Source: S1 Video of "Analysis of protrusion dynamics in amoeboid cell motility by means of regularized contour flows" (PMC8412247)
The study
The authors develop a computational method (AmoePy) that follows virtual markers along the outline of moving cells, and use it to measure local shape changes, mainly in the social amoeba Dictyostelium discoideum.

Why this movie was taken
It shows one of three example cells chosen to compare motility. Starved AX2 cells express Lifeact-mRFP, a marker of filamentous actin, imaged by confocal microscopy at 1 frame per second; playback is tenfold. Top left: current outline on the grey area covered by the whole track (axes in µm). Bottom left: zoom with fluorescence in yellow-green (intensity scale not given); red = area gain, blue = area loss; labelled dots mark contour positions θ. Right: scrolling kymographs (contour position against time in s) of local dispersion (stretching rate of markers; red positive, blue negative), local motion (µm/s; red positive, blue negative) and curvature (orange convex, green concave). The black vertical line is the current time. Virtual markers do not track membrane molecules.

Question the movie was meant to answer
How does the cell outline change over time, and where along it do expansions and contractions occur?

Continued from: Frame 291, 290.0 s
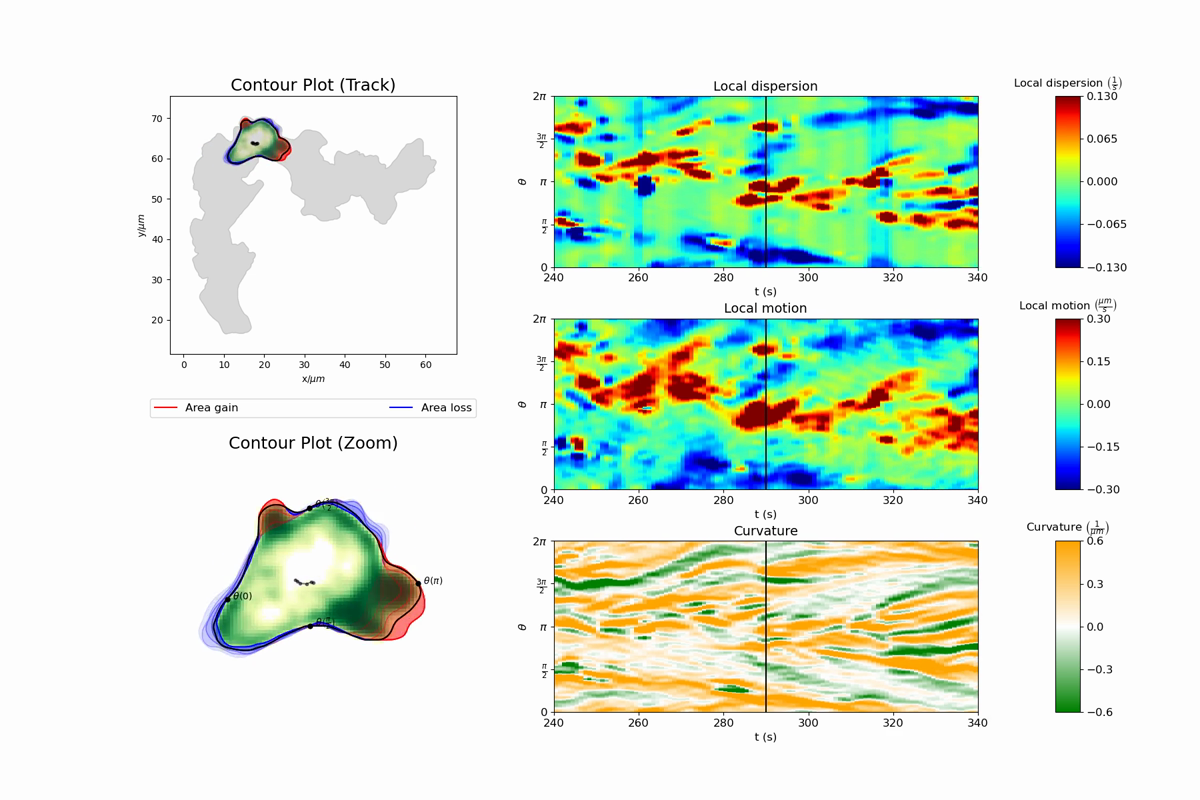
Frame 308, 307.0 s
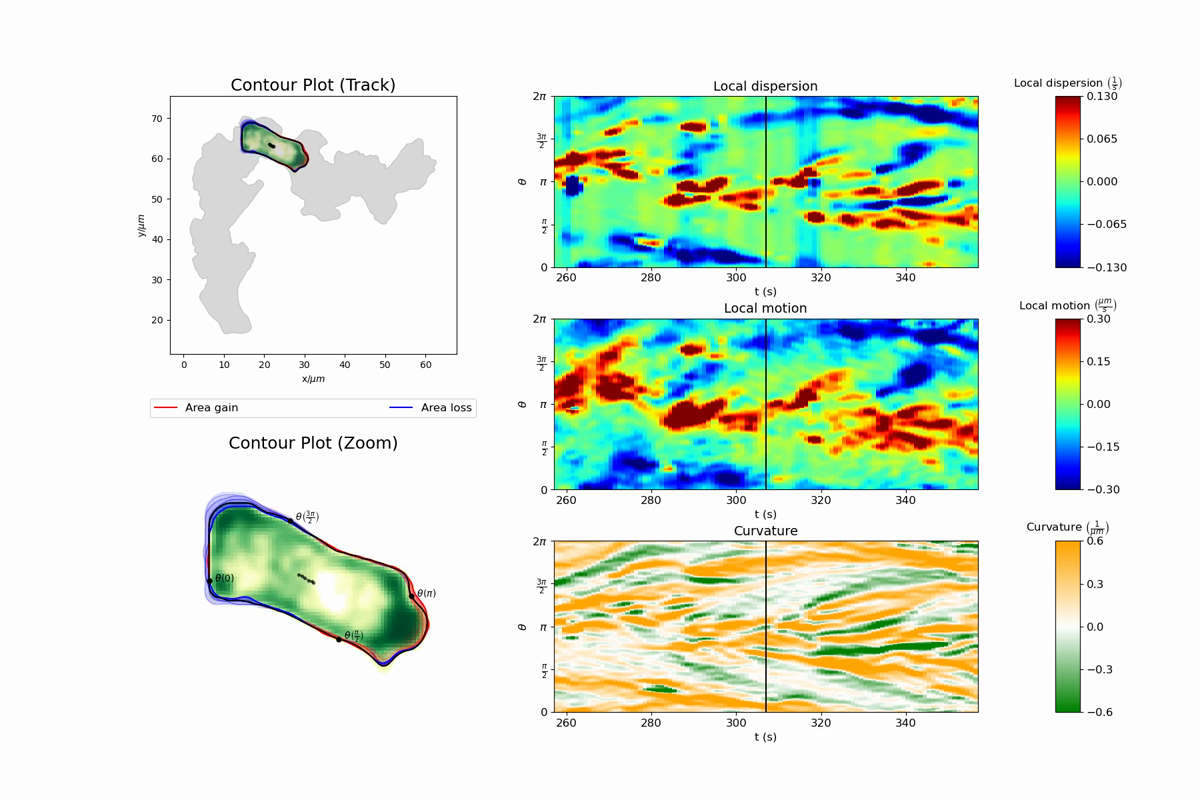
The cell completes its turn: the lobe between π and π/2 becomes the sole front, and its rival ends up in the rear. The rival, between 3π/2 and θ = 0, kept growing and filling with F-actin until about 296 s, then stalled by 298 s and has been withdrawing since 301 s. Its F-actin is still dense but thinning, so some F-actin-rich edge outlasts the advance; there it may now be contractile cortex, though myosin is unseen.

The front advanced fast across its whole width until about 297 s. Fast advance then narrowed to its π/2-facing side and lasted to about 305 s, as its F-actin shrank to a compact cap. A small point grew from its π/2-side corner at 304 s and is already losing area, while the edge near π advances slowly.

The pointed tail between θ = 0 and π/2, under sustained compression, was drawn into a blunt rear. With front and rear now at opposite ends, the cell has straightened into a rod about 2.5 times longer than wide. Its body has moved about 4 µm at a steady pace, so retraction kept it following as the front narrowed.

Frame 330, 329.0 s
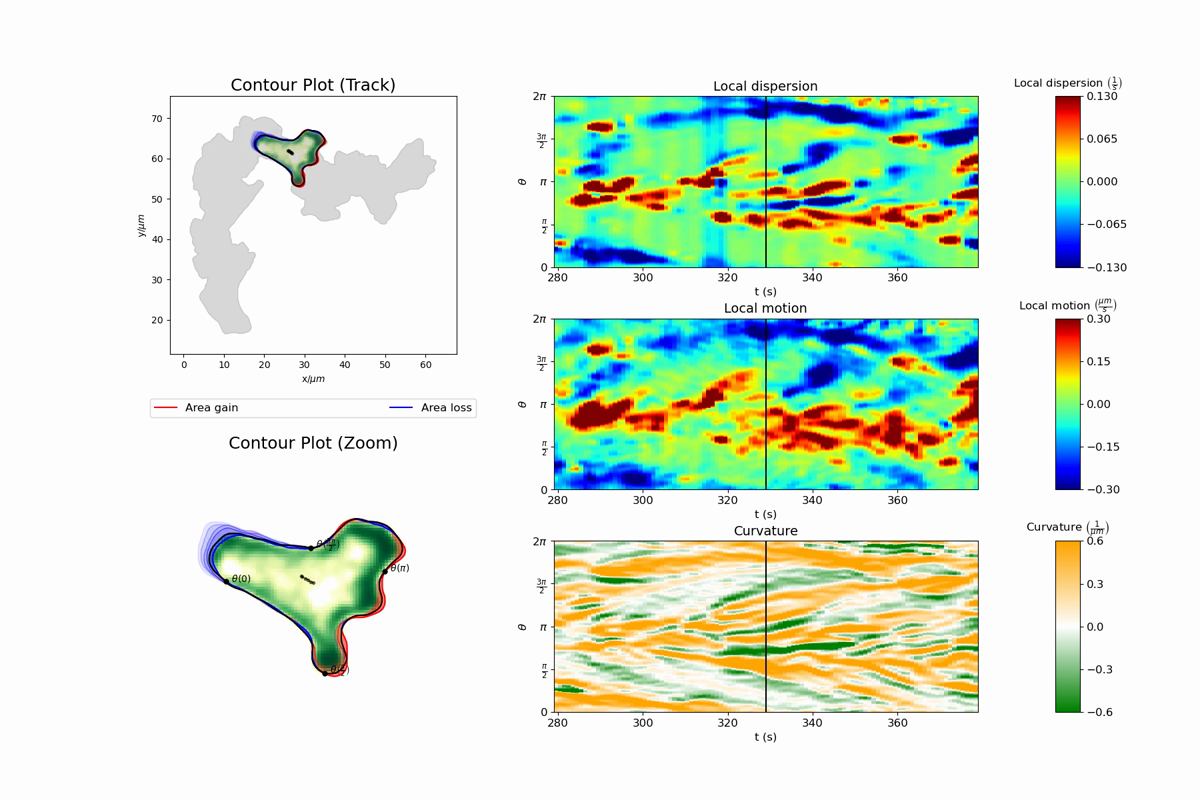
The cell splits its front again, so the single front I described lasted only briefly. From about 311 s the edge near θ = π pushed out, first as a corner and then as a lobe leaning toward 3π/2, which was densely F-actin-rich by 322 s.

A second arm appeared abruptly near π/2 at about 318 s, beside the corner where the small point had retracted. It first showed as a thin-necked knob about 2–3 µm long, then thickened within seconds around an F-actin-rich tip. Part of it had probably grown outside the focal plane before joining the outline, so the initial jump may overstate its speed.

F-actin now lines the edge from the lobe toward the arm, and area is gained mainly on the sides facing the cleft between them. The lobe's outer shoulder is stalling, so the advance is probably swinging away from 3π/2. Meanwhile the rear narrows, loses F-actin at its tip and retracts strongly between 3π/2 and θ = 0, probably under cortical tension, and the body has moved about 5 µm.

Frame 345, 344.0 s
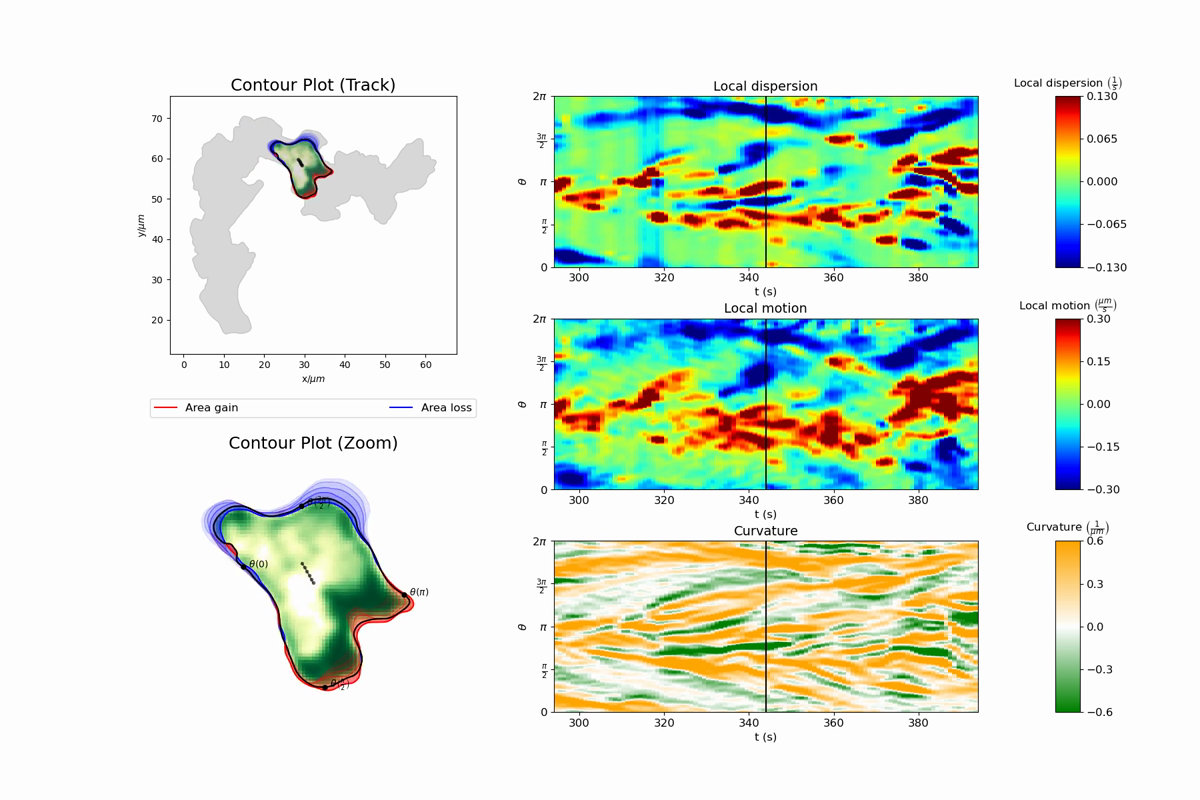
The cell settles the contest by withdrawing the lobe that leaned toward 3π/2 and advancing on two sites between π and π/2. That lobe's outer side began losing area by about 334 s, then retracted quickly and paled as its F-actin thinned. Actin assembly there has probably stopped, letting cortical tension draw it into the new rear. Its inner shoulder behaved oppositely, staying F-actin-rich and pushing out as a pointed corner near π by 342 s, so one lobe can hold both an advancing and a retracting edge.

The arm at π/2 widened into a broad lobe, with pale cytoplasm now extending into its base, and the body followed by about 4 µm. F-actin is dense across both sites and the cleft between them. The cleft shows compression while its edge moves outward. This is what a filling concave edge should produce, so compression here need not mean contraction. The old tail near θ = 0 continues to withdraw.

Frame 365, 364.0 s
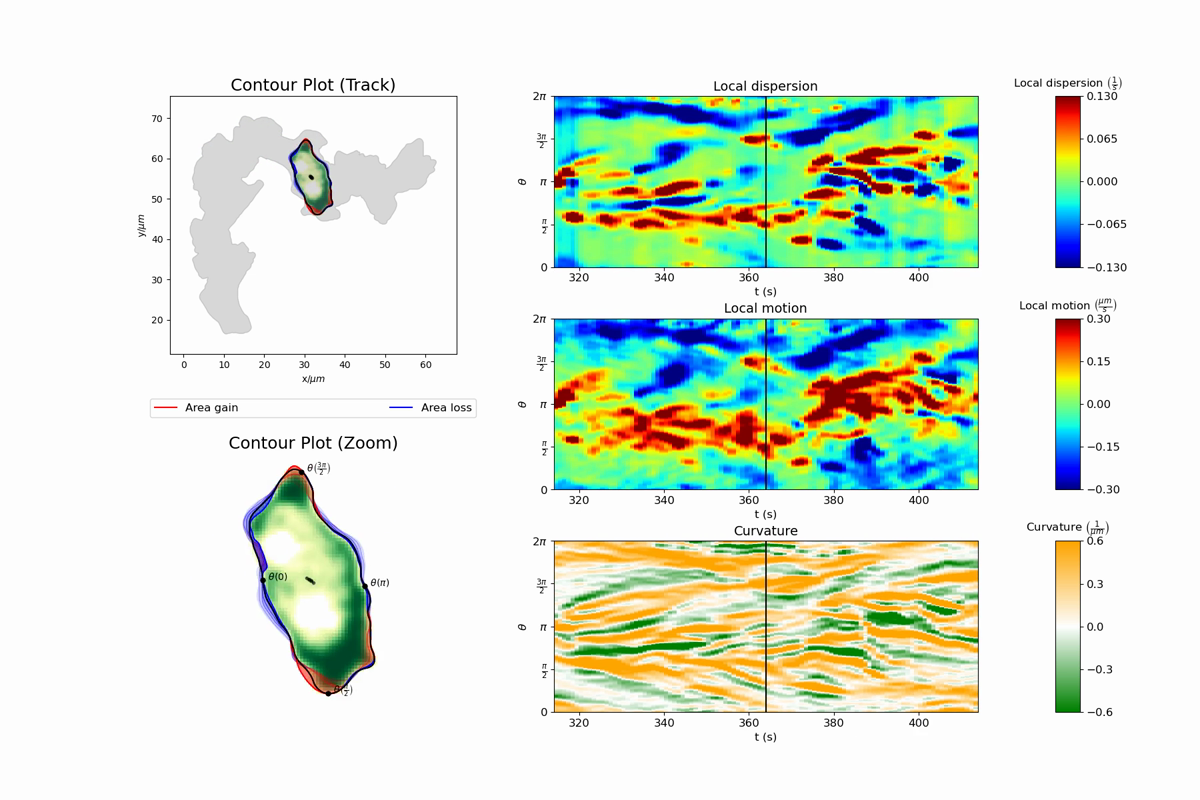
The cell merges its two advancing sites into one front, then opens a rival protrusion at its opposite end. By 351 s the cleft between π and π/2 had filled to a nearly straight, F-actin-lined edge, supporting my reading that compression there meant a concave edge filling. The π corner then stalled and retracted, while the edge toward π/2 advanced fast until about 361 s, carrying the body about 4 µm. Since then the advance has narrowed to the π/2 tip itself.

Near 3π/2, where the old lobe had been withdrawing, a small protrusion appeared by 361 s and now has an F-actin-rich tip. F-actin lined the rear edge just beside it, so new assembly probably began there, and recent retraction did not prevent renewed protrusion. In other starved Dictyostelium cells, rear pseudopods tend to appear when the front is extending slowly (PMC7877599). Pressure-driven blebbing is possible, but the dense F-actin favours an actin-filled tip.

A pale, round area beside θ = 0 has enlarged, and the outline there repeatedly nicks inward. With F-actin at both ends and both flanks losing area, the cell has narrowed into a spindle. Two opposing protrusions probably put it under tension.

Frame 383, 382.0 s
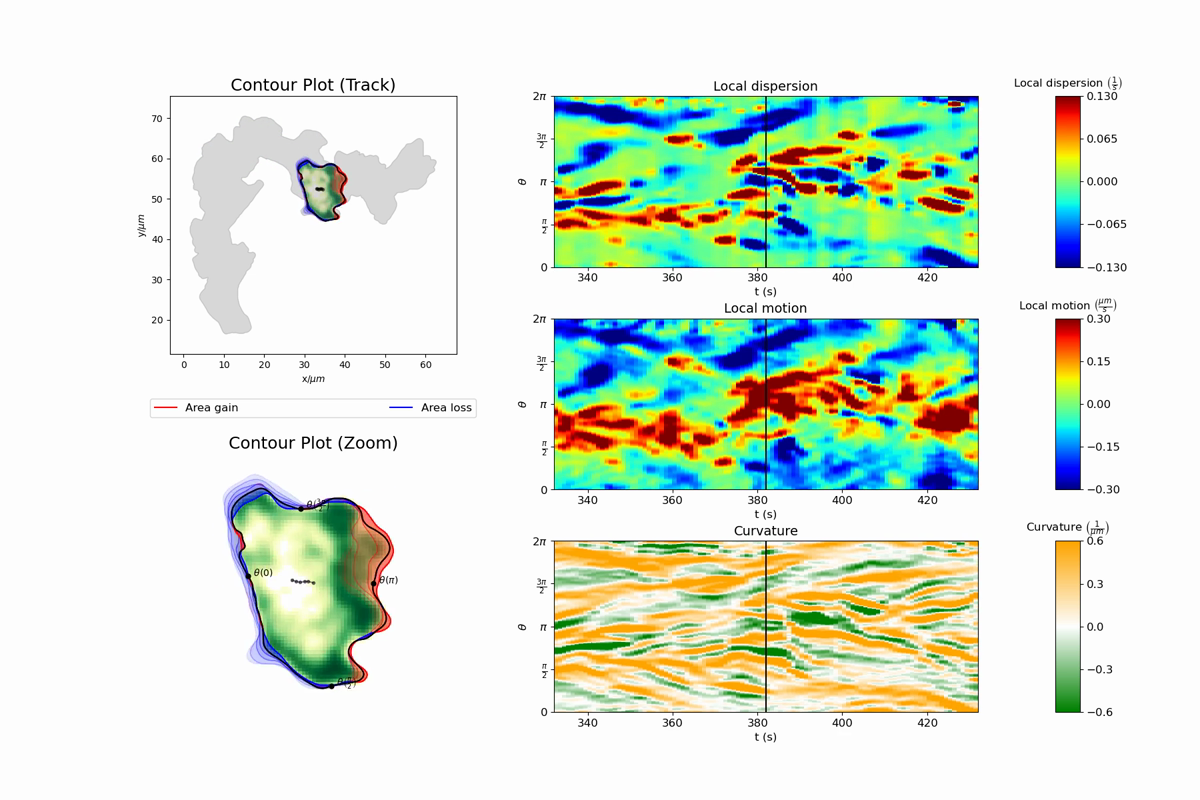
The cell breaks its two-ended deadlock by giving up both ends and making a new front along the flank between them. Both ends had nearly stalled by about 371 s, and outward motion paused along most of the outline. The 3π/2 protrusion then retracted quickly from about 373 s under strong compression, while a brief corner between θ = 0 and π/2 grew and was withdrawing by 379 s.

By 376 s separate bulges had emerged on either side of θ = π, and they now form one broad, lobed, F-actin-rich front that has turned the axis roughly a right angle. The bulge toward π/2 began beside the dense F-actin of the old front, but the one toward 3π/2 began on an edge with little F-actin and filled as it grew. Near-simultaneous bulges on such different edges suggest a wide zone of activation more than one site spreading along old F-actin. Loss of tension between the old ends may have helped, but tension is unseen.

The θ = 0 side is now the rear, and the body has moved about 4 µm. The pale, round area there disappeared by about 380 s, as one did at 182 s, again fitting a vacuole emptying. The old π/2 end keeps dense F-actin but is mostly stalled or retracting, apart from a small lobe beside the new front.

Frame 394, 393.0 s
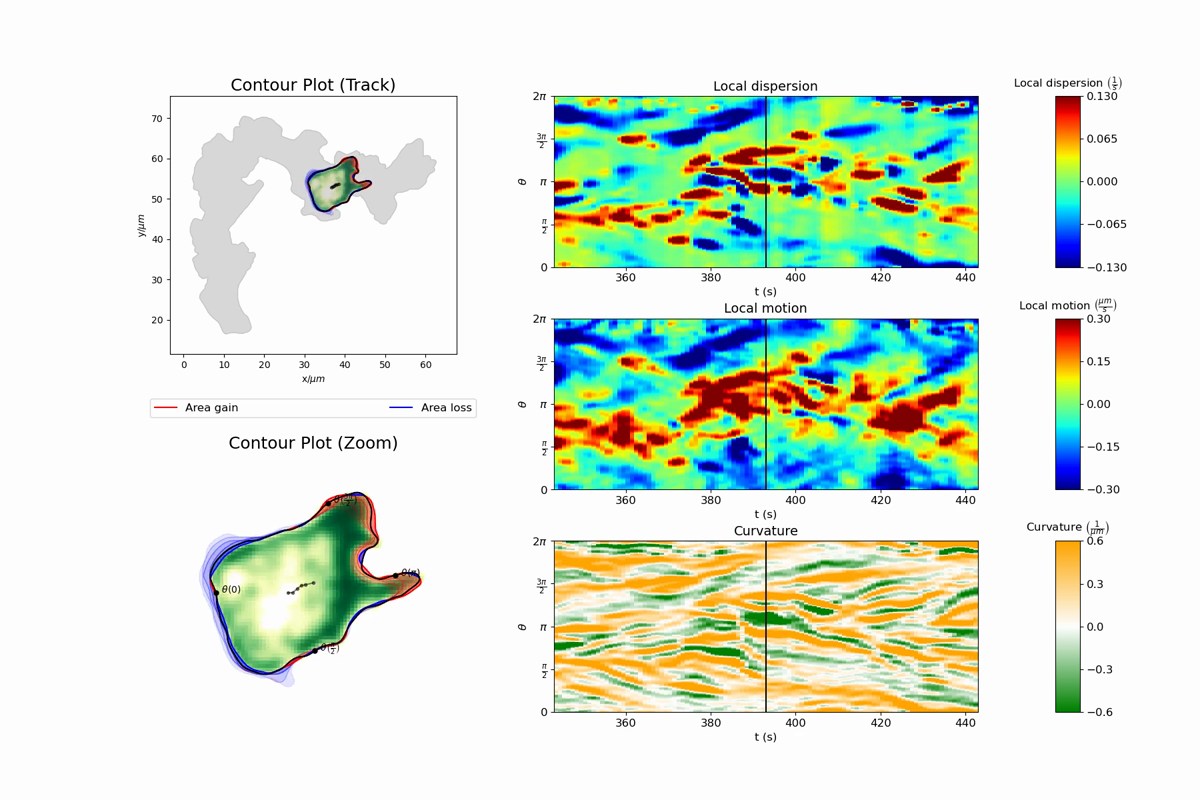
The cell commits to its new direction by pulling in the old π/2 end, but splits the new front into two pseudopods. The small lobe at π/2 stopped advancing by about 386 s, shrank to a thin knob by 389 s and was absorbed by 391 s, with strong compression and loss of its dense F-actin. Actin assembly there has probably stopped, letting cortical tension draw it into the body, which has moved about 3 µm toward the new front as the θ = 0 side withdraws.

The shoulder toward 3π/2 kept growing as a broad, F-actin-rich lobe. Near θ = π, a thin spike at 387 s filled out within about a second into a tapered, F-actin-containing arm. Unlike the spike at 261 s, it therefore looks like a real protrusion; its tip had probably formed outside the focal plane, so its sudden lengthening overstates growth speed.

The cleft between them has deepened, and its base is now retracting slightly, so activation has probably narrowed to two sites.

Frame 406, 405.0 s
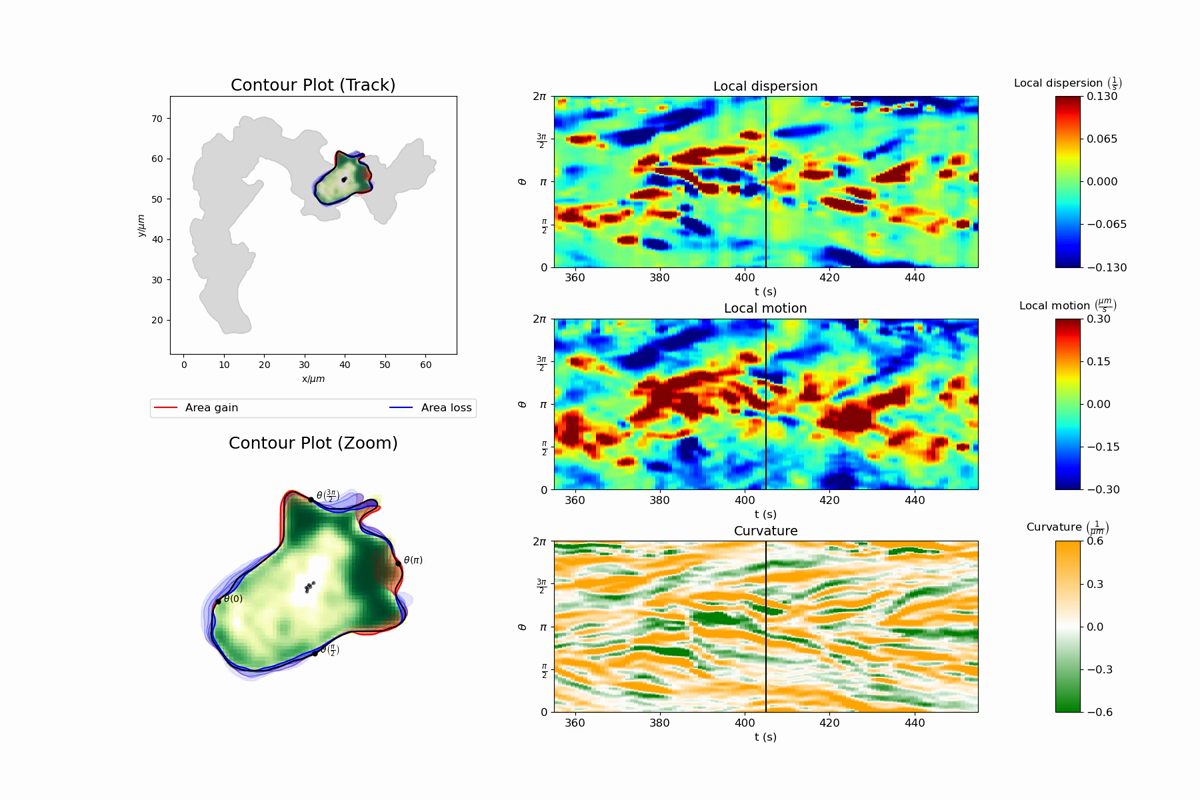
The cell rebuilds one broad front by filling the cleft between its two pseudopods while both tips give way. The cleft's edge began advancing by 395 s and had gained most of its depth by about 401 s, with dense F-actin behind it. That corrects my last note: the base had paused, and activation had not narrowed to two lasting sites. The arm near π stopped growing by about 399 s and was drawn in by 403 s; its base widened into the new front, so only its tip was lost.

The 3π/2 lobe split its behaviour, as an earlier lobe did. Its outer side swelled from 399 s into an F-actin-rich corner leaning toward θ = 0, while its former tip shrank to a thin hook that is still losing area. Actin assembly has probably shifted sideways along the lobe.

The rear between θ = 0 and π/2 keeps withdrawing. The body moved about 3 µm but has nearly stalled, probably because the front at π and the new corner now pull in different directions.

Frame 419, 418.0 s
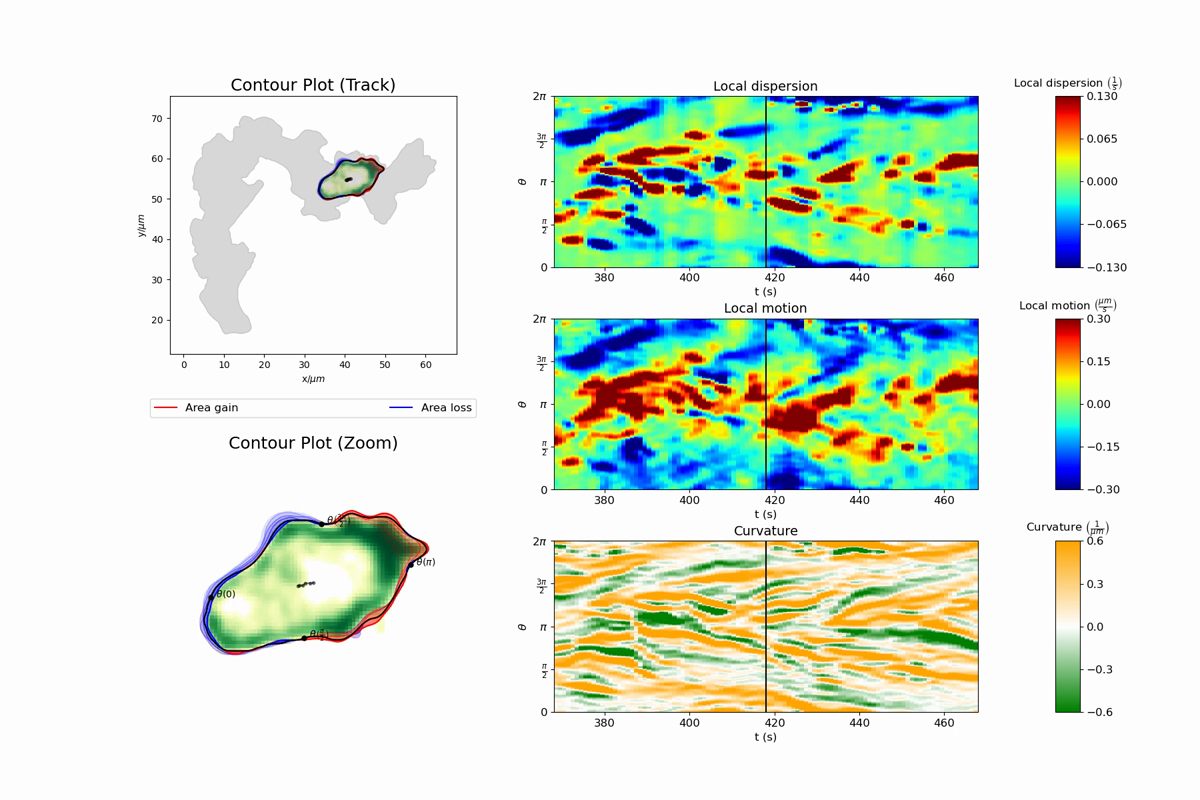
The cell ends its stall by giving up the corner between 3π/2 and θ = 0, then restarts the front near π. That corner was already losing area by 409 s. It then flattened as its dense F-actin faded, so the sideways shift of actin assembly I proposed was short-lived at best. The thin hook was drawn in by about 412 s, while the shoulder beneath it filled forward.

The front itself almost paused around 412 s despite dense F-actin, so opposing pull from the corner was probably not the only cause of the stall. From 414 s two sites expanded on either side of π. The 3π/2-side shoulder grew faster and now ends in a pointed, F-actin-rich tip, while the other has spread into a broad advance toward π/2 with a thinner F-actin edge. Assembly probably resumed at both ends of the existing cap.

The cell has elongated as the old corner and the θ = 0 rear withdraw, probably under cortical tension, and the body has begun to move again, by only 1–2 µm.

